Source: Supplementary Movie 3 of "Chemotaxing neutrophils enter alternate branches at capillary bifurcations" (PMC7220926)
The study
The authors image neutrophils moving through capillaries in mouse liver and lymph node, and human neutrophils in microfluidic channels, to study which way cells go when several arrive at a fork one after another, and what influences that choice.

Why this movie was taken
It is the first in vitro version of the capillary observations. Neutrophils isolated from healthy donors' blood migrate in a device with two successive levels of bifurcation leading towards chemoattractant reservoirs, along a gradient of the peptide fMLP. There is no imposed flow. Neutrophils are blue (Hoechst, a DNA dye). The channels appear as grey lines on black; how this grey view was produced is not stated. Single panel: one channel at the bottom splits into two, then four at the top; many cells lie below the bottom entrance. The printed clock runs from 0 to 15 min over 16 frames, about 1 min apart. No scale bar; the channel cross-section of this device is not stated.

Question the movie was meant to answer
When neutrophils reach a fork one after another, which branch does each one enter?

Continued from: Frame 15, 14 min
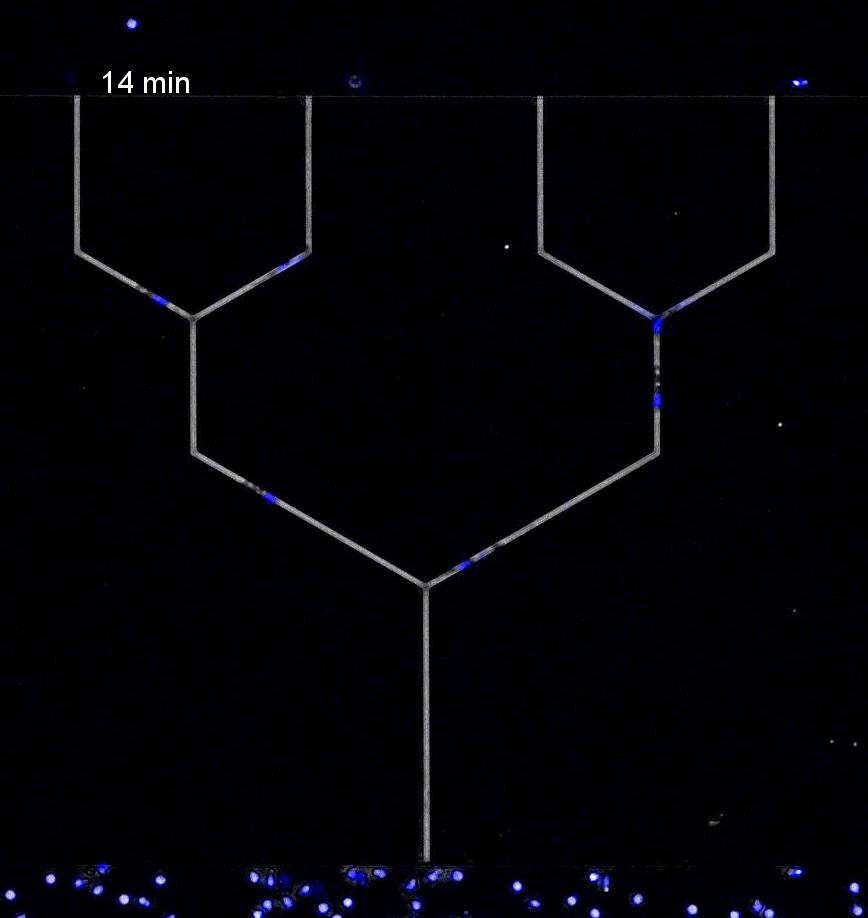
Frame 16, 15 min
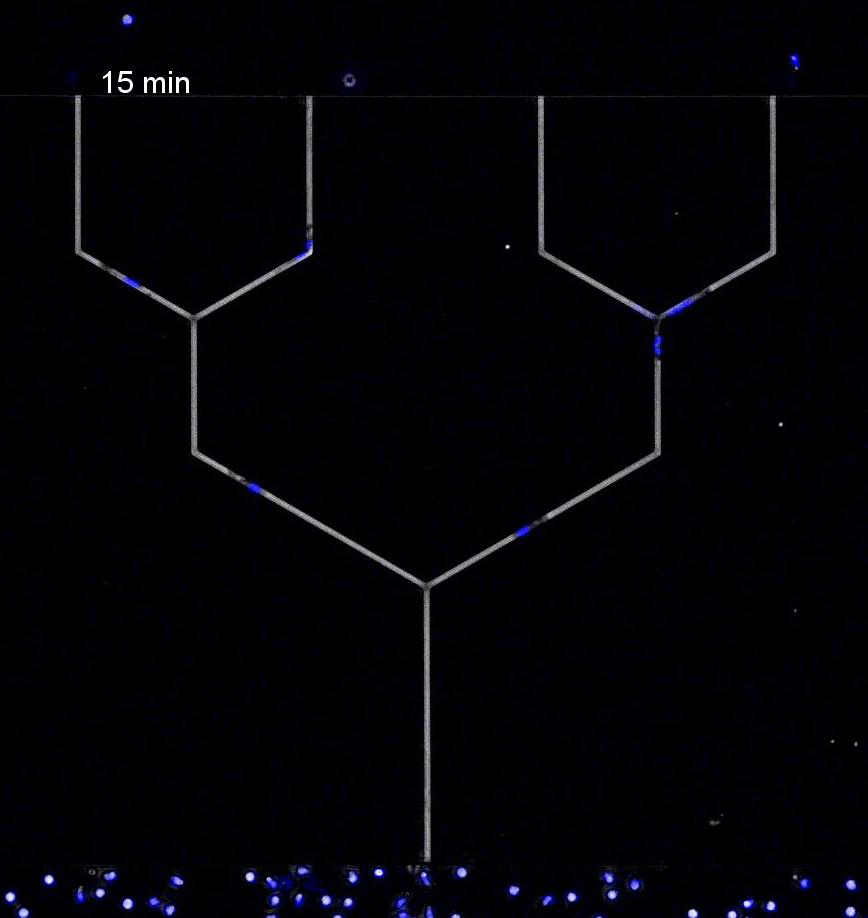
The third neutrophil has brought its nucleus into the right outer arm, ending its pause at the upper fork: the nucleus is stretched inside that arm behind a single dark front. This repeats the first cell's choice, so alternation is not fixed at every fork. Since the first cell had already left, the repeat fits a bias that fades once the occupant exits. It could also be chance. Avoidance of the Hoechst-stained material is less likely, since by 12 min similar amounts remained in both arms.

The fifth neutrophil's front has now reached the same junction while the third occupies the outer arm, predicting inner, but the movie ends before it commits. The slowing persists: the second and sixth cells barely advance, and the seventh, though the fastest in the channels, moves up the right arm at about half its speed before the fork. No eighth has entered.

At the first fork, all seven queue cells alternated. That supports a short-lived influence from the nearest cell ahead, but this movie cannot separate blocked or depleted fMLP from hydraulic load.

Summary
Human neutrophils crawl from a chamber through confining, twice-forked channels toward fMLP. Formyl peptide receptor signalling is known to drive front actin and rear myosin; here, nuclei follow dark, probably nucleus-free fronts. At several forks, cells probably extend into both arms until one front wins, and the pliable nucleus follows.

At 0 min an early leader was already in the left outer arm; it left before 4 min, when a queue of three filled the entry channel. Seven queue cells then took the first fork in alternate arms, right first (about 5 to 14 min). Contests at 11 and 13 min, with fronts probably in both arms, ended within a minute. At the left upper fork, the second and fourth cells also took opposite arms. At the right one, the third repeated the first cell's outer choice, its front there by 14 min and its nucleus by 15 min, after the first had left. From 13 to 15 min all six cells still in the channels slowed together. A cell ahead probably biases front competition briefly, by blocking or depleting fMLP or by adding hydraulic load.

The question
At the first fork, successive neutrophils entered right, left, right, left, right, left, right (frames from 5 to 14 min; the 10, 13 and 15 min frames show the sorting). After the first choice, chance alone would give this 1 time in 64. At the upper forks, the fourth cell avoided the second's occupied arm, but the third repeated the arm the first had vacated, and the fifth had not committed at 15 min. The movie answers clearly which branch each cell took at the first fork, and only partly whether alternation is general. It shows one device with few upper-fork choices and does not identify the cause.

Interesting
1. All six neutrophils in the channels slowed together, to about half their earlier mean speed, from 13 to 15 min, including cells far from any fork. The third cell's stall at the right upper fork falls in this window, so it need not reflect that fork; its slow passage of the first fork came earlier. Gradient decay, receptor desensitisation or hydraulic coupling could explain the slowing. Chamber cells did not slow in step, which argues against a shorter frame interval. The slowing is fairly certain, the cause unknown. Test: longer recordings with a fluorescent gradient tracer and varied numbers of cells in the network.

2. Neutrophils may slow after leaving confinement. The probable early leader advanced little from 6 to 15 min, mostly while channel cells were fast. The first cell also slowed in the reservoir at 13 to 15 min, but some channel cells were then equally slow, so it adds little. Loss of gradient, desensitisation or lost confinement could explain this. Moderate confidence. Test: wide and narrow channels with matched fMLP profiles.

3. Hoechst-stained material at the right upper fork faded gradually from the start, by about a fifth before any queue cell arrived, and was pushed slightly farther into both arms as the first cell passed (8 to 10 min). Tracked nuclei did not fade similarly. Loose DNA losing dye or dispersing is possible; bleaching is not excluded. The fading and shift are fairly certain, the identity is not. Test: DNase, or labelled DNA with faster imaging.

